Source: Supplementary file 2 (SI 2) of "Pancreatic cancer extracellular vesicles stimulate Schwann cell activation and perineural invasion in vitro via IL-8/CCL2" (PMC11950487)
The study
The authors collect extracellular vesicles (EVs) from serum-free medium conditioned for 24 h by human PANC-1 pancreatic cancer cells or HPNE healthy pancreatic duct cells, and test what these vesicles do to human Schwann-like cells in nerve-matrix hydrogels and to cancer cell invasion.

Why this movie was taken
It is one of six recordings (SI 1-6) of EV samples read by nanoparticle tracking on a NanoSight NS300. No cells are filmed: this is a diluted EV suspension pushed through the instrument by continuous syringe flow. The image is greyscale, single panel; brightness is laser light scattered by particles, with no marker described. EVs were isolated by ultracentrifugation, a 100-kDa filter or the ExoQuick Ultra kit. Nothing in the caption or frames says which cell source or isolation method this file shows. Each read lasted 30-60 s; the frame interval and scale are not given, and no clock or scale bar is visible.

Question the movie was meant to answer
How many particles does the EV sample contain, and what sizes are they, judged from their movement?

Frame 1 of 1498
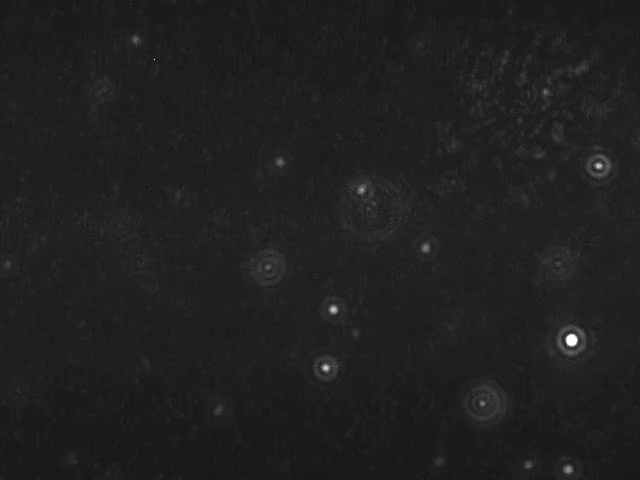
The suspension holds particles that cultured human pancreatic cells, either PANC-1 cancer cells or HPNE duct cells, shed into serum-free medium over a day. In general, cells release such vesicles in two ways: small exosomes form inside multivesicular endosomes and escape when these fuse with the plasma membrane, while larger microvesicles bud directly from the surface. Both are lipid-bilayer sacs carrying proteins and RNA, which is how a tumour might influence Schwann cells in nearby nerve. Once isolated, they are inert cargo carriers, driven only by thermal collisions and the syringe flow. Smaller particles diffuse faster, so tracking their jitter, with the shared drift removed, gives hydrodynamic diameter, and counting them gives concentration.

Here the particles are sparse and mostly well separated, with roughly fifteen to twenty distinct scatterers, suiting individual tracking. Their brightness varies widely, from faint points to one intense scatterer, which suggests a mixed population, because scattering rises steeply with size; depth matters too, since ringed particles probably lie out of focus. The brightest could be a large vesicle or an aggregate. Scattering alone cannot separate vesicles from co-isolated protein clumps or lipoproteins, nor reveal the cell of origin, and one still frame cannot yet give size.

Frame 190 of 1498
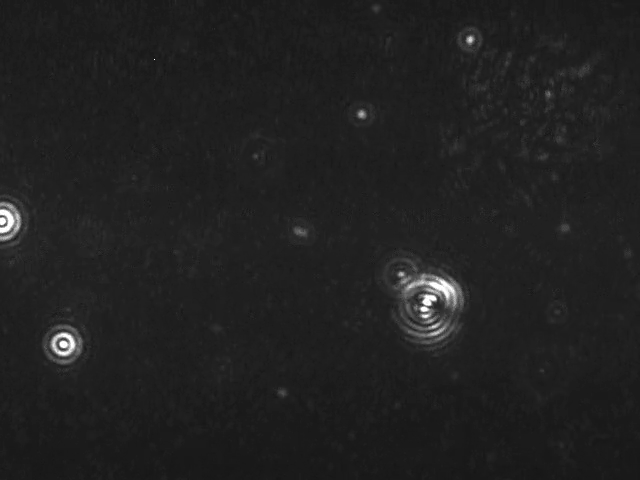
The syringe flow is carrying the vesicle suspension steadily through the laser sheet, so particles leave downstream while new ones enter upstream, letting the count sample fresh fluid. The visible number is not constant: it rises to roughly twenty-five to thirty-five around frame 109, then falls to about a dozen. Most particles drift the same way with smaller sideways wandering, as expected for flow plus Brownian motion. Their speeds differ: one compact scatterer starts upstream of a large ringed particle, moves about 1.6 times as fast and exits first. The flow is probably slower near the chamber walls, so speed along the stream cannot be read as size.

The large ringed particle, faint at first, brightens greatly as it travels, and its paired core becomes single. A change of depth or illumination, perhaps with a non-spherical particle rotating, would explain this better than growth, which supports caution about brightness. A lobed, many-centred scatterer has entered, probably an aggregate of vesicles or protein. The ringed particle beside it recently approached and could simply overlap it at another depth; binding is not shown. Such clusters would be counted as fewer, larger particles.

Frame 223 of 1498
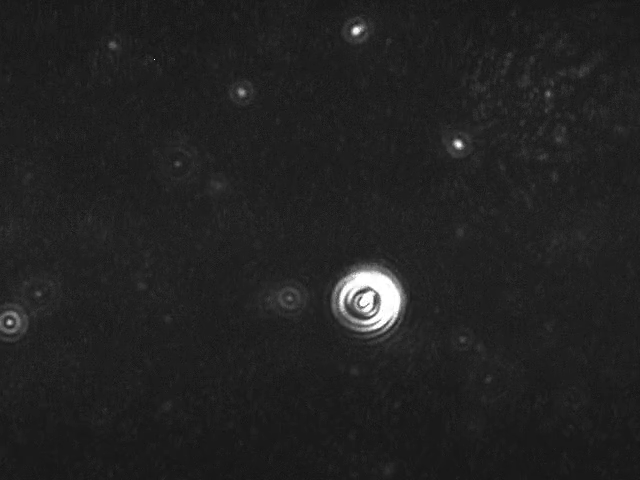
The large lobed scatterer and its ringed neighbour travel as separate bodies. The neighbour moves downstream about twice as fast and now sits clear of it, so they had only overlapped in projection, probably at different depths, rather than bound. The flow sorts other particles similarly: two compact ones also cover about twice the distance of the lobed particle and of the ringed one now leaving downstream. This fits layers of faster and slower fluid, though depth was not measured.

The lobed particle's bright centres stay together while their arrangement and orientation change, consistent with a tumbling cluster of vesicles or protein, although interference within a single large particle could look similar. It then brightens abruptly into a curved core with saturated rings. Reorientation or a shift in depth or illumination is more plausible than growth, since no other particle visibly joins it. Its glare could hide small vesicles nearby and distort its own tracked centre, biasing the count and sizing.

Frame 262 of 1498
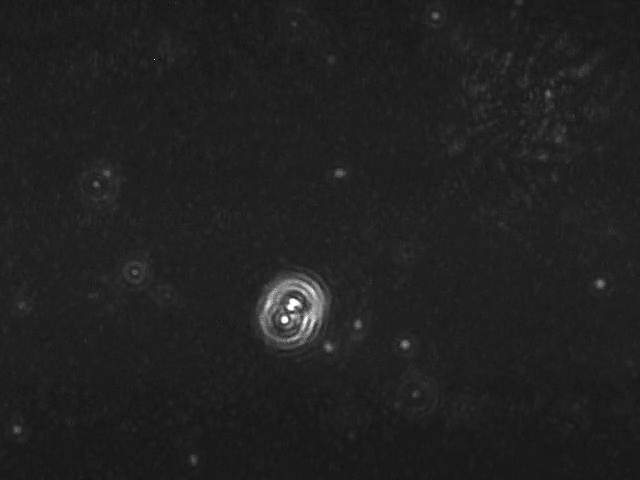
The large lobed particle loses its glare and then recovers much of it while drifting downstream, so its earlier brightening was reversible and does not report growth. Its saturated rings give way to a two-centred core, then a dim row of evenly spaced spots, and finally two bright centres again. A rotating, non-spherical body, such as a vesicle or protein aggregate, probably explains this cycle, helped by shifts in depth or illumination. The even spacing could be interference, so the spots should not be counted as individual vesicles.

Its former ringed neighbour keeps pulling ahead at about twice its speed. A compact particle catches up with the lobed one from upstream and reaches its rings, while another closes on a fainter ringed particle; both may be overlaps in projection, not binding. Several small scatterers fade as they drift, probably leaving the focal or best-lit layer, which shortens the tracks available for sizing.

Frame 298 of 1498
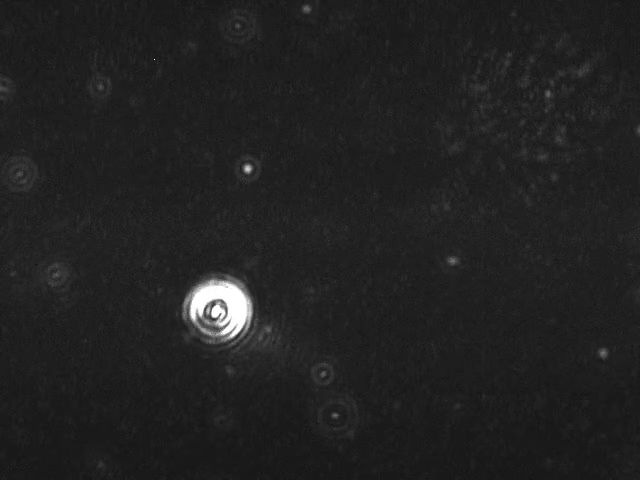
The lobed body probably keeps tumbling as the flow carries it. Its envelope is elongated when two bright centres are visible, rounds up and brightens around a curved core, turns two-centred and elongated again, then ends rounder and saturated. This recurrence strengthens the case for an anisotropic particle, perhaps paired vesicles or a protein-containing aggregate, and weakens any reading as growth.

The suspension also shows the kind of signal the assay needs. A compact scatterer further from the lobed body almost halts for about six frames, then leaps forward and goes on in unequal jumps, probably from individual thermal kicks on top of the drift. A move between slower and faster layers could contribute to its changing pace. The lobed body's shifting pattern displaces its apparent centre, so its own jitter cannot be compared fairly here, and a few steps cannot give a diameter.

Elsewhere, a small ringed particle passes close to a larger, slower one and begins to draw ahead, so that overlap was probably not lasting binding. Compact scatterers upstream of the lobed body fade as they near it; one probably persists as a faint, fringed patch beside it. Its scattered light may hide such particles, biasing the local count low.

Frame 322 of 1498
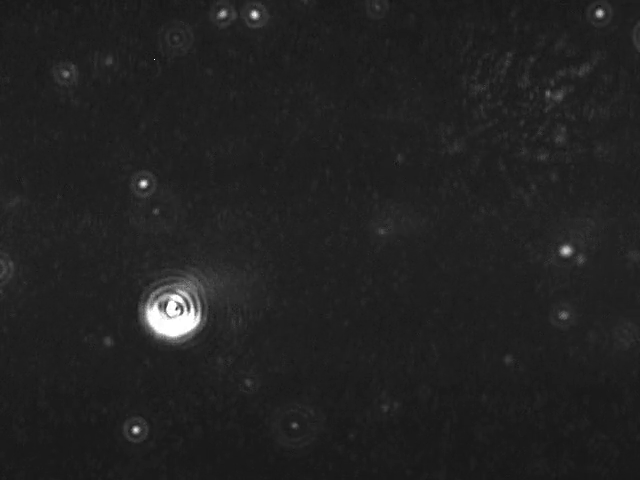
The flow renews the sampled volume here, with several bright compact particles entering from upstream and along one margin. Two arrive side by side and a third has a faint companion, but the spacing changes within both pairs, so neither behaves as a rigid doublet.

The particles share a drift but not a rhythm. A compact one passes the lobed body at more than twice its speed, while a small particle, at first faint and ringed, nearly stalls for about twelve frames as others advance. Longer and shorter steps do not fall together across well-separated particles, so a pulse of the syringe or uneven frame timing is not needed to explain them. Independent thermal kicks, added to local flow that differs with depth, account for them better. This unshared jitter is the size-bearing part of the motion, once each particle's own drift is removed.

The stalled particle also sharpens and brightens, while the ringed one trailing the lobed body fades, probably because they cross the focal or best-lit layer. The lobed body dims and partly recovers again, still without visible growth.

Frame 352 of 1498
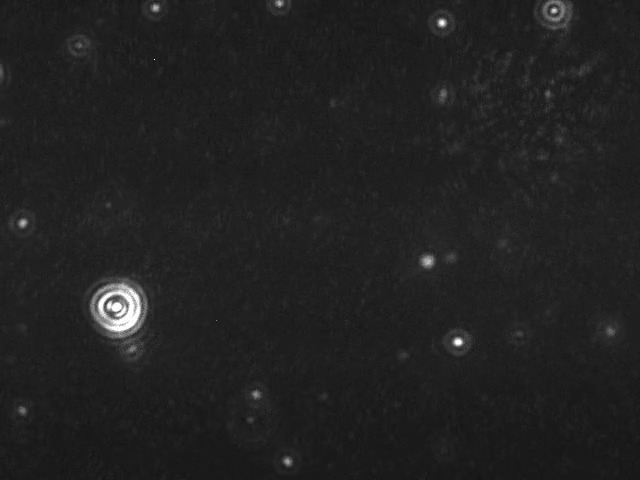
The flow seems to carry the suspension as slower and faster layers. The lobed body and two faint particles with wide rings advance by similar small distances, while sharply focused compact particles cover roughly twice as far. Wide rings indicate defocus, so the slow group probably lies at other depths, perhaps nearer a chamber wall; large size alone would not slow drift. Around this steady drift each particle still steps unevenly in its own way, as expected for Brownian motion.

The side-by-side pair separates steadily as one fades, so those particles were not joined. The lobed body twice drops from saturated glare to a row of spots, then shows nearly concentric rings, consistent with continued tumbling.

Two compact particles close on it from upstream. One brightens, then turns dim and fringed at its margin; a fainter one reaches its rings, shows briefly as a bump on them and is no longer distinguishable. Glare and interference could hide it, so capture is not shown, but its track would probably be cut short.

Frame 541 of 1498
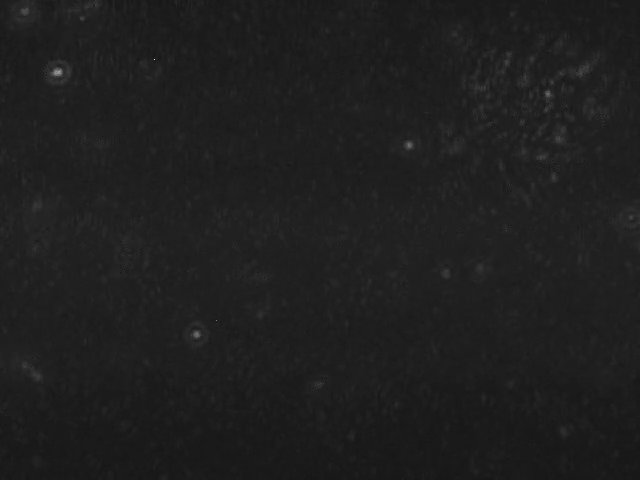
The flow clears the lobed body from the sampled volume. It leaves downstream near frame 430, still ringed, after moving at roughly half the speed of many compact particles, with no visible sign of growth. The dim, fringed particle at its margin first sharpens, brightens and slides past it, and a second sharp one emerges from the downstream side of its rings just where the hidden particle should come out. Both then lead it away, so those meetings were overlaps in projection, not capture.

A ringed particle already near one margin becomes saturated around frame 415, then shrinks optically and dims as it drifts, again pointing to changing depth or illumination rather than size.

The suspension then thins to a handful of clear scatterers, most of them faint. The stationary speckled patch stays equally bright and sharp, so neither lost light nor a changed focus readily explains this; chance variation or uneven mixing could. No crowd of faint vesicles emerges once the glare has gone, although the smallest may scatter too weakly to register. The concentration estimate therefore needs averaging over the whole read.

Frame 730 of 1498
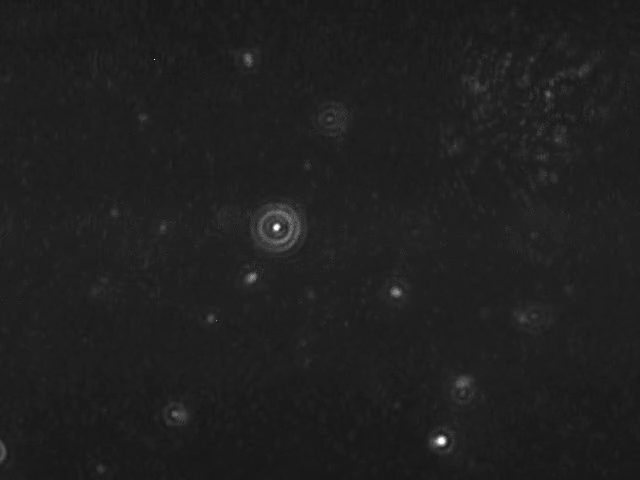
The thinning of the suspension was temporary: the flow brings in a richer stretch of fluid, and about fifteen to twenty scatterers are visible again. New particles appear first at the upstream edge and fill that side while the downstream side is still sparse. This arrival pattern favours uneven mixing or chance spacing, because a change of light or focus should have altered the whole field at once.

A large particle with wide concentric rings enters and drifts downstream at a fairly even pace, with small sideways shifts. It mostly keeps one bright core, unlike the tumbling lobed body, so it is probably more nearly symmetrical: perhaps a large vesicle or a compact aggregate, although wide rings alone may only mean defocus. A fainter wide-ringed particle keeps almost the same pace, while compact ones cover anything from slightly more to about 1.7 times the distance, again fitting slower and faster layers.

Compact scatterers now overlap two ringed particles; one probably came from behind. Binding is not shown, and tracking could merge such pairs.

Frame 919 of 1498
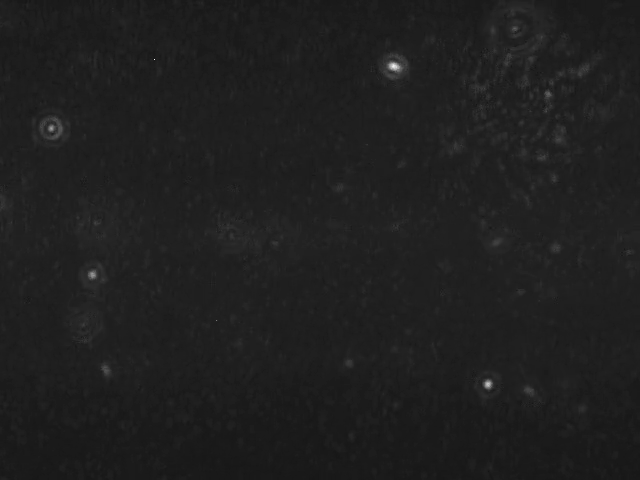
The flow empties this richer stretch again. The two wide-ringed particles reach the downstream edge, few clear scatterers follow, and about ten, mostly faint, are visible now as fresh ones enter upstream. This second swing suggests that particles arrive in clumps, by chance or uneven mixing, so a short count would be unreliable.

The initially fainter ringed particle speeds up by roughly a third and overtakes the larger one, which does not speed up. As it does so its rings tighten and its core brightens, so it has probably wandered into a faster, better-focused layer. Here speed and focus change together in a single particle, which is direct support for layers of flow at different depths. Both become saturated near the downstream edge, with similar off-centre cores, although the larger one first dims almost to nothing for a few frames. A third ringed particle brightens on the same side, and a later one does so more weakly. Independent growth would hardly share a place, so particles there probably cross better light or focus. Some compact particles seem to fade along the route instead, so position and depth probably both bias brightness and detection, making diffusion the safer measure of vesicle size.

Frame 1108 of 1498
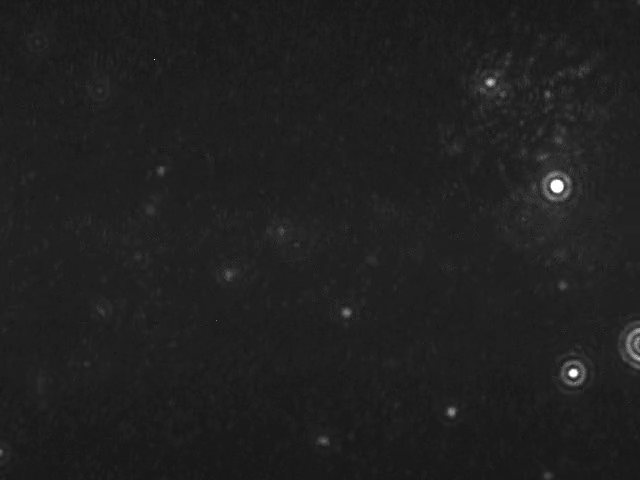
The flow replenishes the suspension again: roughly fifteen scatterers are now visible, many faint, against about ten before. Three bright ringed particles have newly entered on the upstream side, so the mix of faint and strong scatterers, like the count, changes from one stretch of fluid to the next.

One particle appears upstream already saturated, stays so until about frame 1012, then dwindles within a few frames to a modest spot that drifts on toward the downstream edge. Isolated vesicles would not shrink like this, so changing light or focus is likelier. This limits my earlier idea of better conditions near the downstream edge. A slower wide-ringed particle instead leaves across a side margin, cutting its track short.

A compact scatterer reaches a ringed one from upstream, wanders from one side of it to the other and stays close for about sixty frames. Its shifting place and spacing favour overlap over rigid binding, though a loose link cannot be excluded. The ringed pattern then gives way to a sharp, bright spot beside a second sharp particle, which arrived separately as another faint ringed body. These two brighten nearly together, but then one dips and recovers while the other fades, as expected for independent depths. Merged tracks here would misstate both number and size.

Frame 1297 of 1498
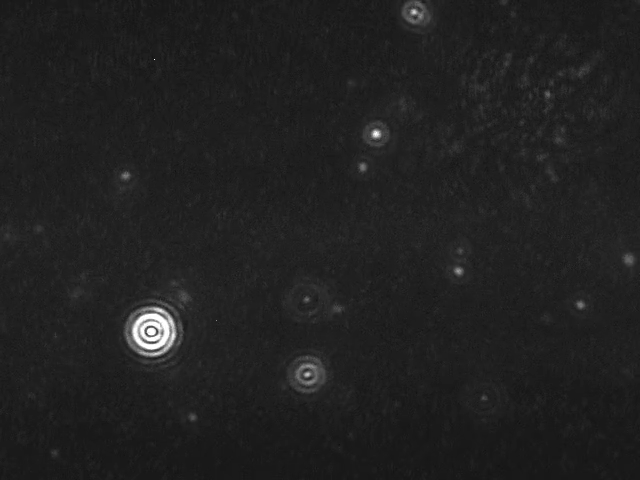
The flow exchanges much of the suspension while the visible count settles near fifteen to twenty, so the number holds while the mix changes. Of the three bright ringed particles that had entered upstream, two cross and leave; the one with the largest ring pattern, in a slower layer, covers about two-thirds of their distance and is still in the downstream half.

Each flickers in its own way. The largest swings again and again between saturated glare and a dim pattern around a single core, often reversing between samplings three frames apart. Its rings stay nearly round and concentric throughout. One companion brightens and then dwindles to a compact spot, while the other dims and recovers more than once, its core at times elongated or split. Growth or shrinkage could not reverse so fast or so independently. Rotation of non-spherical vesicles or aggregates, or jitter in depth, is likelier.

These two companions do not step together: the one with the elongated core once lags markedly while the other barely slows. A shared pulse cannot explain that difference, so Brownian displacement or local flow must contribute, though these few steps cannot give a size. A two-centred scatterer now enters, perhaps another aggregate.

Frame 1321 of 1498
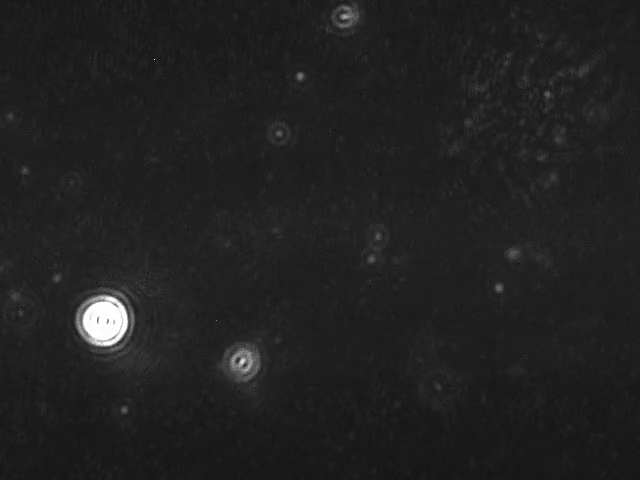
The particle with the largest ring pattern is probably still tumbling as the slow flow carries it toward the downstream edge. It swings between saturated glare and dimmer rings around a single core three times over little distance, ending saturated with a row of spots at its centre, while its ringed neighbour shows no matching flares. Uneven lighting or a shared focus shift would not do this, so an anisotropic vesicle or aggregate is likelier.

It need not be big. Since it entered it has jittered about as strongly as many compact particles, which is not what a very large body would do, and wide rings can come from defocus. Its flares also reverse within three frames, whereas the earlier lobed body, which jittered much less along the flow, kept each state for about six frames or more. In general, rotation slows even more steeply with size than translation, so both signs suggest that the lobed body is the larger of the two, although depth jitter could mimic some of this.

The neighbour's core goes from single to split, and the two-centred scatterer at the margin also dims, elongates and rebrightens, suggesting similar rotation.

Two compact particles approach and separate; one sharpens while the other dims and becomes ringed, pointing to different depths, not binding. Another close pair changes spacing and orientation, so it is not clearly a rigid doublet.

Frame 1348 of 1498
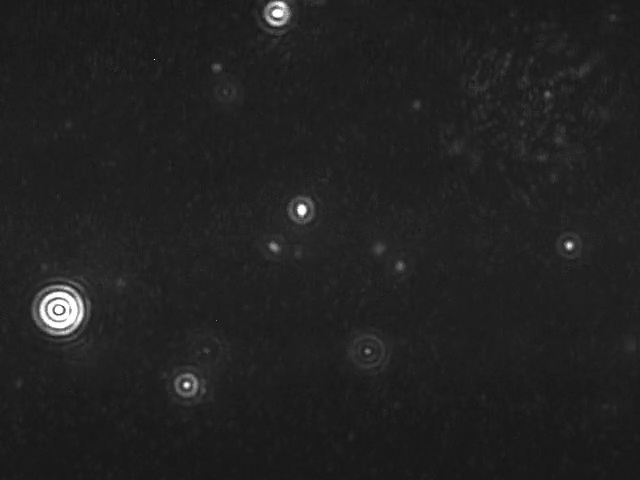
The suspension now gives a clearer glimpse of Brownian motion. A compact scatterer near one margin wanders sideways and takes one small step upstream while its ringed neighbour advances, and later a faint particle with wide rings, well behind the bright neighbour of the largest ringed body, also slips back. A shared flow pulse cannot explain these reversals, so thermal kicks probably dominate those steps. The second case also warns that wide rings can surround a small, defocused particle, not just a large vesicle.

The largest ringed body dims into an elongated, banded pattern, flares, becomes concentric, flares and dims again. The two-centred particle at the margin also dims, but flares later and stays bright, while the neighbour's split core becomes mostly single, with one brief elongation. Their differing timing still favours separate rotation or depth changes over growth.

Two upstream particles converge, exchange order and part, so they did not bind. In another close pair, one sharpens and becomes bright as they separate, probably by entering focus or better light, so brightness again misleads about size.

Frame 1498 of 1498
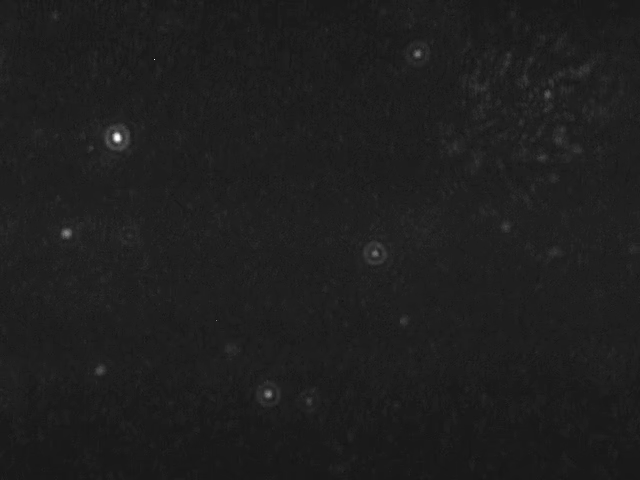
The flow clears the bright ringed bodies and ends the read in another sparse stretch. The one with the largest ring pattern leaves first, still saturated. Its bright neighbour brightens, its core briefly elongates, and it follows. The two-centred particle outlasts both, crossing partly over the side margin and coming back before it flares and leaves. That sideways wander could break one particle's track into two. A compact particle reaches its rings from upstream as they near the edge, so overlap cannot be separated from binding here.

About ten scatterers remain, only one of them bright. One compact particle, followed along a plausible path, brightens, fades almost to nothing and partly recovers; another, faint and ringed, probably becomes the bright one. Such changes fit depth or illumination, not size.

The repeated swings support averaging concentration over the whole read. The frames confirm a mixed suspension, but they do not give vesicle diameters, identity or cell of origin.

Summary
Human pancreatic cells, PANC-1 or HPNE, released the vesicles into culture medium before the recording. Here isolated particles move passively, by steady syringe flow plus thermal collisions, as the flow exchanges the sampled fluid. The file gives no seconds, so times are frame numbers.

About fifteen to twenty scatterers were visible at frame 1, and roughly twenty-five to thirty-five near 109. Numbers fell to about a dozen at 190, passed twenty near 352 and dropped to a handful at 541. They recovered to fifteen to twenty at 730, fell to about ten at 919, returned to fifteen to twenty by 1108-1297, and ended near ten. A lobed body drifted slowly through from about 86 to 430, and a brightly ringed one from about 1108 to 1378; both flared and dimmed repeatedly, probably by tumbling. Particles that met often separated again. Compact particles commonly outran wide-ringed ones, and one ringed particle sped up as it came into focus, which supports faster and slower fluid layers. Uneven arrival best explains the swings in count, since the stationary speckle stayed unchanged; nothing shows vesicles forming, growing or disappearing.

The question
The movie answers the question partly. It shows a sparse, mixed suspension averaging about sixteen visible scatterers, ranging from about six to the low thirties. One EV protocol aims for about 20-60 per field (PMC3760643), so this sample is rather dilute for a precise count. The number is not a concentration: the sampled volume and dilution are unknown, faint particles may be missed, and the count varies somewhat more than pure chance would give. Other work finds that more video replicates improve precision (PMC5675884).

Sizes remain unanswered, but the needed signal is present throughout. Each particle jitters around its own drift, and the jitter of well-separated particles is not detectably shared, so it is probably Brownian rather than a flow pulse. Its strength differs several-fold between particles, consistent with a range of sizes. Diameters still require scale, frame interval, temperature and viscosity. Brightness and ring width are poor substitutes: the brightly ringed body of 1108-1378 jitters about as much as many compact particles.

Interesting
First, the two flaring bodies behave differently. The lobed one keeps each state for about six frames or more and jitters little along the flow; the ringed one reverses within three frames and jitters freely. That suggests a larger aggregate and a smaller anisotropic particle. I am fairly confident that the lobed one is non-spherical, but unsure what either is, and tracking cannot distinguish vesicle aggregates from large vesicles (PMC3760643). Cryo-electron microscopy would help. So might counts before and after mild detergent, which should destroy vesicles but may spare protein clumps; detergent itself can disturb a NanoSight reading (PMC11080698), so a detergent-only control is essential.

Second, several close pairs part without sticking, for example around 322-385 and 1321-1348. Dispersed vesicles may resist aggregation, though most meetings were probably overlaps at different depths, so confidence is low. Tracking in three dimensions, or repeated sizing over hours at several concentrations and salt levels, would test this.

Third, faint compact particles coexist with a few very strong scatterers. The mixture could reflect endosome-derived and surface-budded vesicles, or co-isolated lipoprotein and protein, which scatter-mode tracking cannot tell apart (PMC8068037). Heterogeneity is likely; its origin is a guess. Size-fractionated samples could be stained for membrane, tetraspanins and apolipoproteins, comparing PANC-1, HPNE and medium without cells.

